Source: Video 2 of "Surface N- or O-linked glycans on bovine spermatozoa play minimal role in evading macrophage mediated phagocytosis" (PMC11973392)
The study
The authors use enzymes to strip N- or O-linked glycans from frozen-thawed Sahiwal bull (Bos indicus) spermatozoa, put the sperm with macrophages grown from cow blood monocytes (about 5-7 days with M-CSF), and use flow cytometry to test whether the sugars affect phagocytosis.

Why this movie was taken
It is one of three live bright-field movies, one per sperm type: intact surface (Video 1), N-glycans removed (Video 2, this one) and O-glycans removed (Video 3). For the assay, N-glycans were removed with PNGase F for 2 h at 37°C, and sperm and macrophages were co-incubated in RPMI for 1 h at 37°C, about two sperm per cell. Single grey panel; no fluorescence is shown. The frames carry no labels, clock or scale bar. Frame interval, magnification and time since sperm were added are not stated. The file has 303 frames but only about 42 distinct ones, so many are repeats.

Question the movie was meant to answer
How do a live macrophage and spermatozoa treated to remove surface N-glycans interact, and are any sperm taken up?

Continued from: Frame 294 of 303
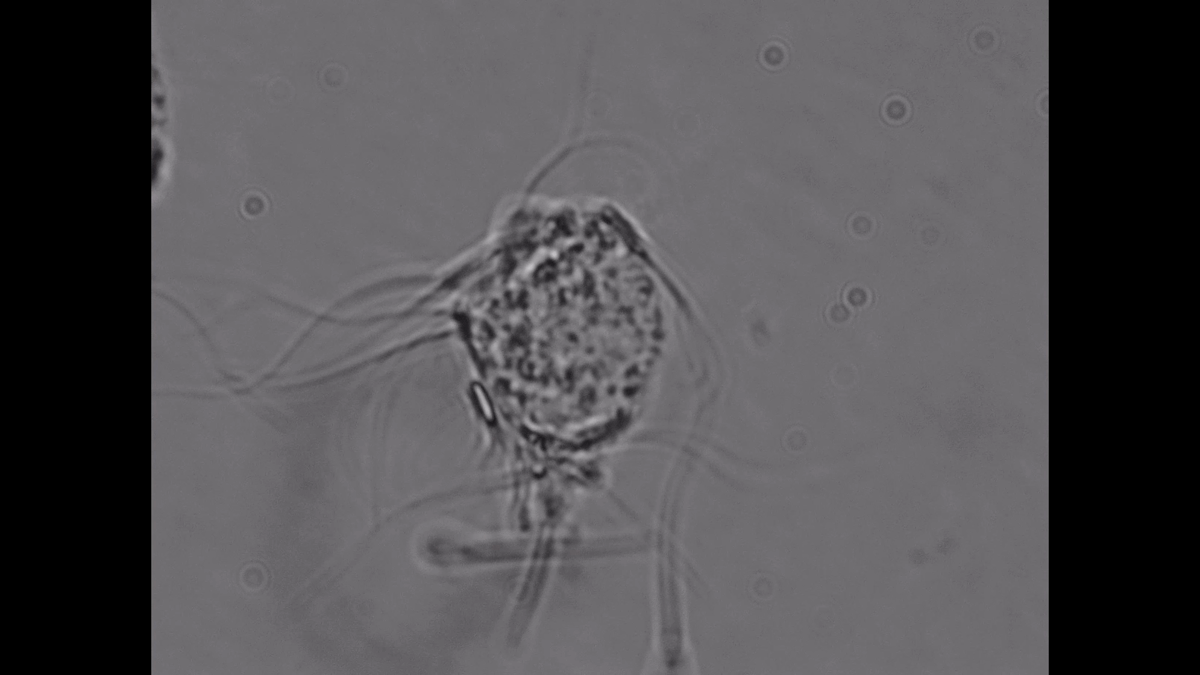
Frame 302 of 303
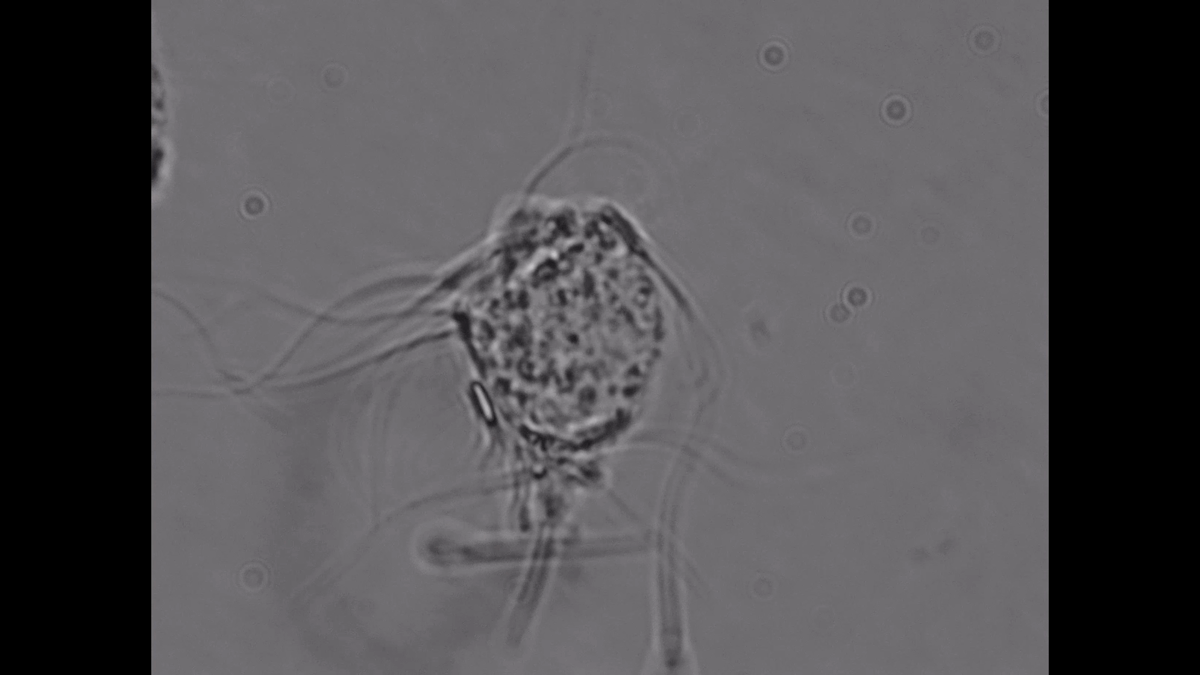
The macrophage ends the movie with its sperm still bound at its margin, while its small vesicles rearrange once more. Granules through its middle become darker and more separate, including one near the cell's centre, while the refractile head and the larger vesicles low on the opposite flank stay put. Small vesicles shifting slightly in depth or jostling would explain this, and none heads toward a sperm.

The tail beside the cell's base keeps its shallow S, with only faint differences in its outer part. Its few small early shifts, active or passive, were therefore followed by a long phase without detectable displacement, detachment or engulfment. Several sperm treated to remove N-glycans can thus stay attached to one macrophage. Heads already internalised before filming, or slower uptake, remain possible; settling that needs an inside-outside stain or longer imaging, and the role of N-glycans needs the intact-sperm comparison.

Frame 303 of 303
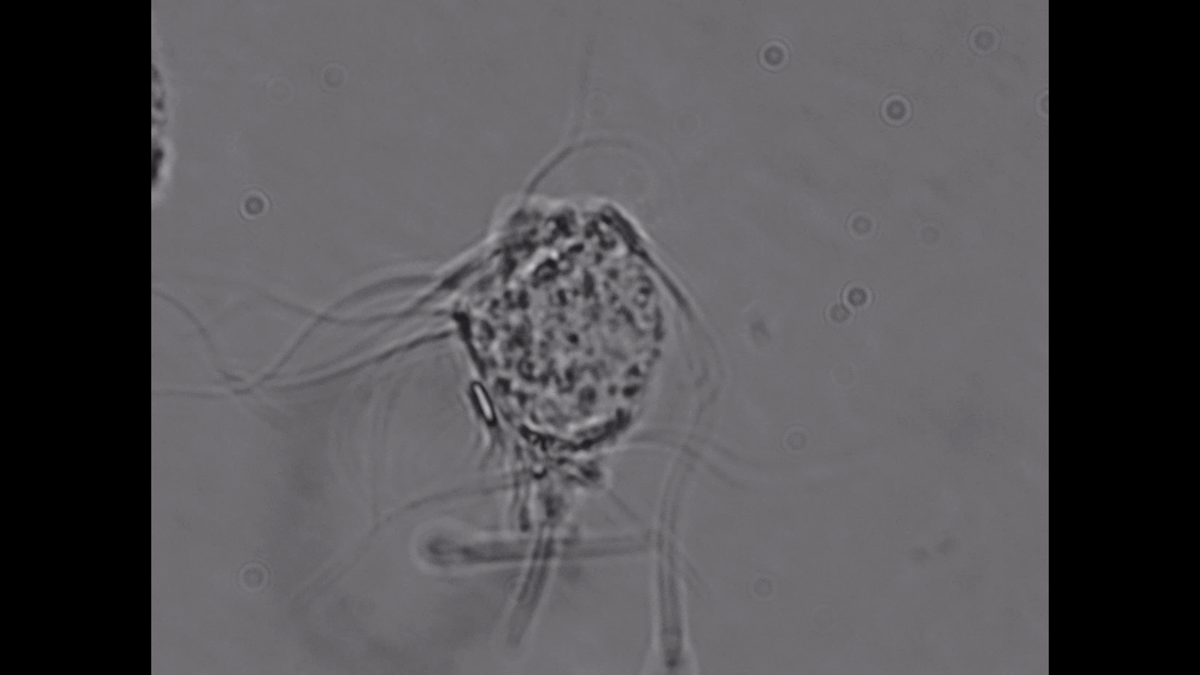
The macrophage and its bound sperm do not visibly change in this last step: granules, border heads and tails all match the previous frame, including the quiet tail beside the cell's base. This is probably a repeated exposure, so it says nothing further about whether that sperm's flagellum has stopped for good or whether the macrophage's vesicles are at rest.

The movie therefore closes on stable attachment, with several PNGase F-treated sperm held at one macrophage's margin and no engulfment seen from start to finish.

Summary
A macrophage takes up a target by binding its surface, pushing membrane around it with actin, and closing it into a phagosome. Here only the binding stage is evident. At frame 1, one granule-packed macrophage already holds several PNGase F-treated sperm, with a refractile body that is probably an edge-on head on its flank, other likely heads along its border, and tails extending outward. Near the base, some out-of-focus sperm probably have their heads away from the cell. From frames 19 to about 90, one tail beside the base shifted slightly and faded more than its neighbours, most clearly at frames 19 and 54 to 63, then returned to the shallow S it had at frame 1. Its shifts were less than a tenth of the length of a border profile, so passive wobble explains them as well as a live axoneme. From frame 99 to the end no displacement was detectable. The macrophage's small vesicles rearranged in every new exposure without net direction, probably by jostling or moving through focus, while larger ones mostly stayed put. Its outline stayed constant, no membrane advanced, and no sperm visibly detached or moved inward. The image changes only about every ninth frame, and real durations are unknown.

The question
The movie answers the question partly. It shows that a macrophage can hold several sperm treated to remove N-glycans: the refractile body, border profiles and most tails keep their places from frame 1 to frame 303. It does not demonstrate uptake. Frames 1, 81, 169, 258 and 303 show the same external tails and refractile body, with no phagocytic cup or tail shortening. Small rings and a rosette inside the cell (about frames 214 to 303) changed form in place and were not convincing phagosomes. Heads internalised before filming, or uptake slower than the movie, remain possible. The companion movies of intact and O-glycan-stripped sperm also show a macrophage holding several sperm without clear engulfment in the frames compared. With one encounter followed per condition, the movies cannot show what N-glycan loss does, and PNGase F efficiency is not visible.

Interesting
1. Several tails fan out from one macrophage, more sperm than the two-per-cell average. Early binding may promote further capture, or sperm may have clumped first. The crowding is clear and also occurs with intact sperm; its cause is not clear. Counting sperm per cell against a random (Poisson) expectation, and filming from sperm addition, would test this.

2. The tail at the base moves only slightly, then sits in its starting shape. Weak dynein activity limited by ATP or the tether could do this, or a passive flagellum could be displaced and spring back. I am fairly sure that it moved more than its neighbours, but not that the movement was active, and compression may hide small movements in the quiet phase. High-speed imaging with a viability dye, and free sperm as controls, would help.

3. The macrophage looks rounded, without visible ruffles or an advancing edge, while its vesicles jostle. It may be poorly spread, stressed or stalled in engulfment. The macrophage facing O-glycan-stripped sperm rearranges its interior to a similar degree, so the jostling does not look specific to N-glycan loss. My confidence about the cell's state is low, because thin lamellae can escape bright-field. A viability dye, live actin and lysosome markers, and vesicle tracking with and without ATP depletion would distinguish these.

